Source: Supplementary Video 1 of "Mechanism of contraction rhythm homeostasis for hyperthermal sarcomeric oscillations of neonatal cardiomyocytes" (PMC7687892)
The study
The authors culture heart muscle cells from one-day-old Wistar rats, warm them locally with a 1550 nm infrared laser from about 37 °C to roughly 38–42 °C, measure the length of individual sarcomeres at high time resolution, and compare the measurements with a numerical model of a myofibril.

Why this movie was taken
It is the basic high-speed recording of a spontaneously beating, living cardiomyocyte subjected to heating. The cells express AcGFP-tagged α-actinin, which marks the Z-lines (bright bands); the distance between neighbouring Z-lines along a myofibril is the sarcomere length. Single greyscale panel, epifluorescence, excited at 488 nm. Calcium is not shown. Recorded at 500 frames per second (2 ms per frame); it is not certain that every file frame is one camera frame. No clock is printed, and when heating starts relative to the clip is not stated. Scale bar (white, top right) 5 µm.

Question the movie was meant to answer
How do the lengths of individual sarcomeres change over time in a heated cell, and how do neighbouring sarcomeres along a myofibril behave relative to one another?

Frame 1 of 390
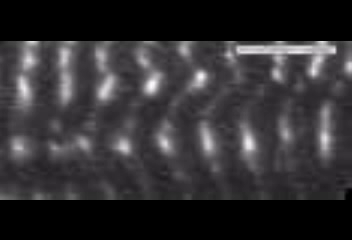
This is part of a living neonatal rat heart muscle cell, with at least two neighbouring myofibrils running lengthwise through it. AcGFP-α-actinin marks the Z-lines, where actin filaments of opposite polarity are cross-linked; each interval between Z-lines is one sarcomere, with unlabelled myosin filaments at its centre. In a normal beat, calcium released from the sarcoplasmic reticulum binds troponin, tropomyosin shifts, and myosin heads pull the Z-lines together; calcium reuptake then lets the sarcomere re-extend. Because sarcomeres are linked in series, one can shorten by stretching its neighbours even when the whole fibril barely changes length. Warming speeds cross-bridge cycling and, in other work, can partly activate thin filaments without a calcium rise, so the experiment asks how each sarcomere and its neighbours respond.

At this moment the sarcomeres are intact but uneven. Most are about 2 µm long, yet in the upper myofibril they range from roughly 1.7 to 2.4 µm, and the Z-lines bend or fall out of register between the two fibrils. That may reflect unequal force along the chain, or simply the looser alignment typical of cultured neonatal cells. One frame cannot say whether the cell is contracting, relaxing or already heated.

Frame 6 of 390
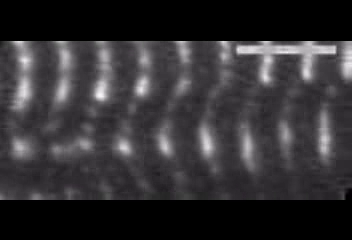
The sarcomeres of the upper myofibril have traded length with one another. Two long sarcomeres left of the middle shortened from about 2.3–2.4 to 2.1 µm, while several sarcomeres further right lengthened from roughly 1.7–1.9 to 2.0–2.1 µm. The Z-lines between the two groups slid left, by up to about 0.9 µm, yet the visible chain kept nearly the same total length. The unevenness in the first note was therefore largely transient force imbalance, not fixed misalignment.

Probably the short sarcomeres lost force or yielded, letting the stretched ones shorten by active pull, passive recoil or both; whether calcium was changing cannot be seen. The lower fibril barely moved, so lateral coupling allows considerable independence.

Most redistribution finished by frame 3, then the chain settled. If each frame were 2 ms, this shortening would outpace ordinary cardiac myosin-driven sliding, suggesting recoil or omitted camera frames. Heating cannot be inferred yet.

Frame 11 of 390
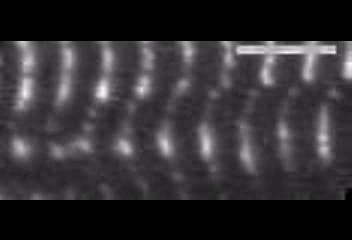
The sarcomeres hold nearly steady after their earlier exchange of length. All those in view along the upper myofibril now measure about 2.0–2.1 µm, and no sarcomere shortens clearly at a neighbour's expense. Their Z-lines shift right together by only about 0.1–0.15 µm, mostly within the first two frames and mainly in their upper parts. Neighbours moving together with almost unchanged spacing suggests that this segment is being carried slightly by sarcomeres outside the view, or is completing a small elastic recoil. The lower fibril keeps its position and spacing, again showing limited lateral coupling.

Even lengths imply that forces along the chain are close to balanced for now. That would fit low cross-bridge force, with titin and other elastic elements evening out the lengths, but similarly active sarcomeres could also balance one another. The pause supports the view that the initial unevenness was largely transient. It does not reveal the calcium level or whether heating has begun.

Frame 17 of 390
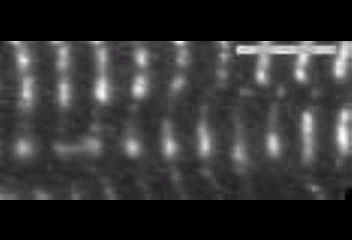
The lower myofibril has now begun contracting as a unit. Its sarcomeres right of the middle, about 2.0 µm long at the start, shortened together to roughly 1.7–1.8 µm. Z-lines toward the right end moved left by up to 0.8 µm, while those left of the middle moved right by 0.2–0.45 µm, so they converged on a nearly stationary Z-line in between. Shortening began around frame 14 toward the right, and the rightward pull became clear only by frames 15–16. At the left, the smeared Z-line lengthened by roughly 0.2 µm and the segment containing it grew slightly, from about 5.3 to 5.5 µm, probably because weaker sarcomeres there were stretched by stronger ones.

The upper fibril shortened only slightly, most of its sarcomeres going from about 2.05 to 1.95 µm. Shortening of several neighbours together, unlike the earlier exchange of length, probably reflects myosin pulling after shared activation, such as a beat. Calcium release, warming or both could be responsible. The lower fibril's earlier stillness was therefore not inactivity.

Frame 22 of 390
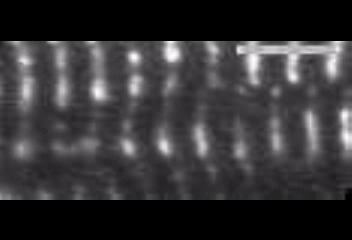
The two myofibrils have fallen out of step: the lower one holds its contraction and then starts to re-extend, while the upper one catches up. From frame 17 to about 20 the upper chain keeps shortening, its right end drawn left by roughly 0.35 µm, then slows. Its left sarcomeres reach about 1.8–1.9 µm, but those near the middle stay at 2.0–2.1 µm, probably because they are weaker or more loaded and so held out by their neighbours.

The lower fibril yields abruptly at frames 20–21. Z-lines on either side of its nearly stationary point move apart by about 0.1–0.2 µm each. One sarcomere there lengthens most, from about 1.75 to 1.95 µm, while the rightmost does not lengthen. The yield is partial, leaving the fibril's mean near 1.86 µm, well short of its resting 2.0 µm.

Partial, uneven yielding inside a still-contracted fibril suggests local cross-bridge detachment, with load and titin restoring length, rather than relaxation of the whole cell. This is compatible with a beat still in progress. The differing phases need something beyond one simultaneous calcium signal, such as unequal load or later activation of the upper fibril.

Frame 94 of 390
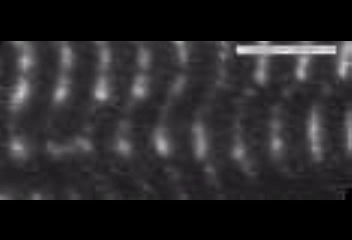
The cell has beaten steadily, and during the latest beat its sarcomeres break into fast oscillation. The lower fibril contracted from about frames 14, 44 and 74, its mean sarcomere length falling each time from 2.0 to 1.76 µm; the top of the upper fibril follows about three frames later. The first two beats end in a burst of uneven yielding (27–31, 57–61), when single sarcomeres briefly reach 2.2–2.3 µm, and then the sarcomeres rest evenly near 2.0 µm for about a dozen frames.

The third beat finds no such rest. From about frames 80–85 sarcomeres lengthen and shorten by 0.2–0.3 µm every four to five frames: the lower fibril extends at 85, shortens at 87, extends at 89, and by 94 is contracting again, 20 frames after the previous onset instead of 30.

The slow beats are probably driven by calcium, which cycles near 1 Hz in such cells (PMC8996058). The fast rhythm resembles the calcium-independent, 5–10 Hz cross-bridge oscillation that warming induces (PMC13542557). Both rates fit stored frames roughly 30 ms apart; at 2 ms the cell would beat 17 times a second. The timing suggests heating began, but neither temperature nor calcium is shown.

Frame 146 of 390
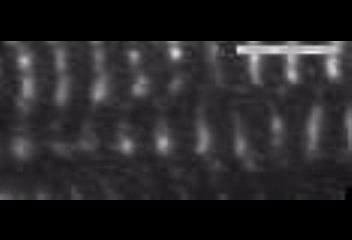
The sarcomeres now oscillate continuously, a fast rhythm riding on faster beats. Single sarcomeres lengthen and shorten every four to five frames, typically over about 0.25 µm. One near the middle of the lower fibril runs 2.14 µm at frame 127, 1.84 at 129, 2.14 at 131 and 1.82 at 135. Underneath, the fibril as a whole still contracts about every 20 frames, reaching its shortest mean of about 1.78 µm near frames 98, 117 and 138; the upper fibril's top follows a few frames later.

The resting state has gone. The lower fibril re-extends to 1.95–2.0 µm only momentarily, near 108 and 131, and its average is about 1.87 µm, so cross-bridges probably carry some force throughout. No sarcomere collapses and Z-lines stay intact, which argues against contracture.

The fast rhythm weakens when the fibril is most contracted and swells as it re-extends. At full activation most cross-bridges are probably attached and sarcomeres hold one another short; as activation falls, myosin detaching under strain lets one sarcomere give way while others still pull. In other work slow calcium-dependent contractions coexist with such oscillation in warmed cells (PMC13542557). Neither calcium nor heat is shown here.

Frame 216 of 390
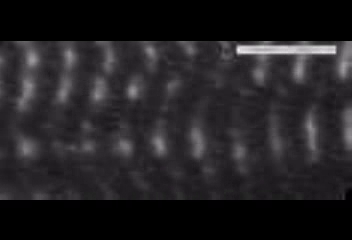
The sarcomeres keep both rhythms. The lower fibril contracts about every 23 frames, its mean falling to about 1.8 µm near frames 157, 180 and 203 and returning to 2.0 µm only briefly, near 174 and 193–195. Within each cycle single sarcomeres still lengthen and shorten every four to five frames: the rightmost one measured peaks at 2.1–2.2 µm at 164, 168, 188 and 192. These swings stay small around 177–183 and 198–205, when the fibril is most contracted, and grow as it re-extends. Their tempo hardly changes, so activation probably sets how far sarcomeres swing more than how fast cross-bridges cycle.

The fast rhythm also works between strands. In the upper fibril, Z-lines that are aligned at 204 are sheared by up to 1 µm at 216, their upper segments displaced toward the right, yet one frame earlier the lower segments led slightly. Meanwhile the right part of this fibril slid outward by about 0.5–0.6 µm between 213 and 216.

Earlier notes treated this fibril as one unit, but it is probably at least two strands, whose cross-bridges yield and reattach at different moments. Lateral links then seem compliant enough to permit slip, while elasticity and shared load bring the strands back.

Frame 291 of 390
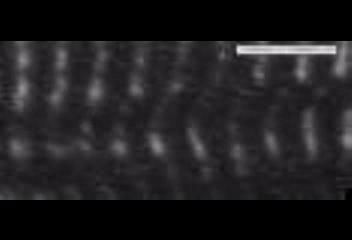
The sarcomeres keep oscillating on both time scales, between about 1.7 and 2.15 µm, with no contracture or loss of Z-lines. The lower fibril contracts near frames 227, 251 and 273, some 22–24 frames apart, and re-extends to about 2.0 µm only in passing.

The latest re-extension, from 277 to 291, goes in pulses. The lower fibril's mean rises from 1.79 µm to 1.90 at 279, drops to 1.83, reaches 1.95 at 283–284, drops to 1.89, reaches 1.99 at 287 and drops again by 290. From 283 the top of the upper fibril pulses nearly in step, extending around 283, 287 and 291 and shortening at 285 and 289. Sarcomeres within a fibril are not all in phase: at 289 the two on the left of the lower group are near 2.07 µm while those to their right are already back to 1.85 µm.

Each pulse probably reflects cross-bridges yielding under strain and reattaching while activation falls slowly, so relaxation is a staircase rather than a glide. Neighbours pass length along the chain one or two frames apart. The strands of the upper fibril slip at 289–290 and are nearly in register at 291, so the slip is quickly reversible. Calcium and heating remain unseen.

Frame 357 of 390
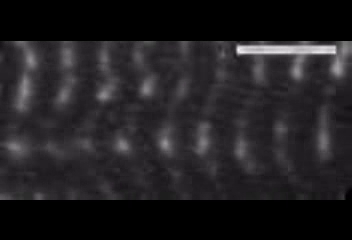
The fast oscillation fades and a near-ordinary beat returns. Up to about frame 340 sarcomeres still lengthen and shorten every four to five frames, while the lower fibril contracts near frames 298 and 319. Then its next contraction is smooth: the mean falls from 1.9 µm at 340 to 1.77 µm at 345, with its sarcomeres shortening together. It stays near 1.87 µm through 354 with weaker ripples in a few sarcomeres, then gives way abruptly; the left sarcomere of the group jumps from 1.83 to 2.22 µm in one frame, and by 356–357 the mean reaches 2.03 µm. The upper fibril's top lags, shortest near 349–350.

This contraction comes 26 frames after the last, slower than before, and the final burst of yielding resembles the end of the movie's first beats. Probably cross-bridges left the oscillation-permissive state, as cooling would cause, while calcium-driven activation continued; a drop in baseline calcium could also do it, and neither is shown.

The upper fibril's strands slip in either direction: at the fourth Z-line the upper segment lies about 0.9 µm right of the lower at 336, but 0.5–0.6 µm left at 357. Which strand yields first probably depends on local cross-bridge detachment.

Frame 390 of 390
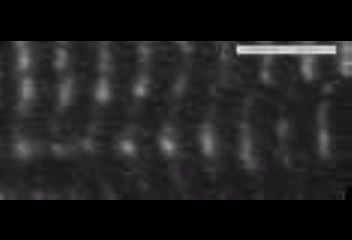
The sarcomeres have recovered a true rest between beats. From about frame 359 to 368 both fibrils lie quietly near 2.0 µm, the first sustained rest since frame 72. The lower fibril then contracts smoothly from 369 to 375, its mean falling from about 2.0 to 1.77 µm, 30 frames after the previous contraction, as in the opening beats. The lower strand of the upper fibril is shortest near 378 and its top near 380, so activation or mechanical response still seems to arrive later across the cell.

Relaxation remains uneven. By 382 the left sarcomeres of this lower-fibril group yield to about 2.0 µm while those to their right stay near 1.7–1.8 µm. By 385 the pattern reverses: the rightmost has yielded to 2.1 µm, the others have shortened to 1.8 µm, and the Z-lines between slide left by about 1 µm. All then give way by 387. Probably cross-bridges detach in one group and reattach as the next yields. The upper strands shear by nearly 1 µm at 387 and are almost realigned at 390.

Such exchange at the end of a beat also occurred before the fast oscillation, so it is not by itself a sign of warming. What has gone is its continuous repetition, consistent with cooling, though temperature is not shown.

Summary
Sarcomeres shorten when myosin pulls Z-lines together, and titin, load and cross-bridge detachment let them re-extend. Linked in series, they also stretch one another. The cell passes through three phases. At first it beats about every 30 frames (contracted near 18, 48 and 77) and rests near 2.0 µm between. From about 80–85 to 340 every tracked sarcomere oscillates every four to five frames, by roughly 0.25 µm, on top of faster beats 19–26 frames apart, with no sustained rest; the lower fibril's median length falls from 2.0 to 1.87 µm. Smooth contractions then return near 345 and 375, 30 frames apart, with a quiet rest at 359–368. Sarcomeres mostly ranged from 1.7 to 2.2 µm, without contracture. Stored frames are probably about 30 ms apart: that puts beats near 1 Hz and the fast rhythm near 7 Hz, matching other work (PMC8996058, PMC13542557), whereas 2 ms would mean 17 beats a second. With only four or five frames per cycle, waveform and true yielding speed are not resolved.

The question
Largely answered for length, not for cause. The fast rhythm keeps a nearly constant period while its size changes: smallest when a fibril is most contracted, about twice as large during re-extension. Neighbours share beat-scale shortening but not the fast phase. Some lower-fibril pairs move mostly together, while several upper-fibril pairs are more often opposed. Along the upper fibril's top strand, exchange between sarcomeres keeps chain length steadier than chance averaging would; in the lower fibril it does not. The likely explanation is strain-dependent cross-bridge detachment and reattachment, superimposed on calcium-driven beats. Onset near 80 and loss near 340 fit heating on and off, but temperature and calcium are not shown. Uneven exchange also ends ordinary beats (27–31, 57–61, 382–387), so warming probably sustains a behaviour already latent in the chain.

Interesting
1. Strands of the upper fibril slip past one another by up to about 1 µm, in either direction (216, 336, 357, 387), then realign within a few frames; slip also occurs before the oscillation (58). Desmin links may be compliant here. The slip is fairly certain, its cause speculative. Desmin knockdown with strand-by-strand tracking would test it.

2. Contraction is staggered across the cell: the upper fibril's lower strand follows the lower fibril by one to two frames and its top by three to five, in all three phases. Calcium may arrive later, or these strands may carry more load. The lag is well supported, its cause open. Fast calcium imaging alongside Z-line tracking would separate the two.

3. One α-actinin streak on the lower fibril's left runs lengthwise and stretches by about 0.2 µm in the opening beats (17, 48), while the sarcomeres to its right shorten. It may be an immature or split Z-line acting as a compliant weak link. Its persistence is clear, its identity uncertain. Super-resolution imaging of α-actinin, titin and myosin, plus tracking over days, would show whether it matures.

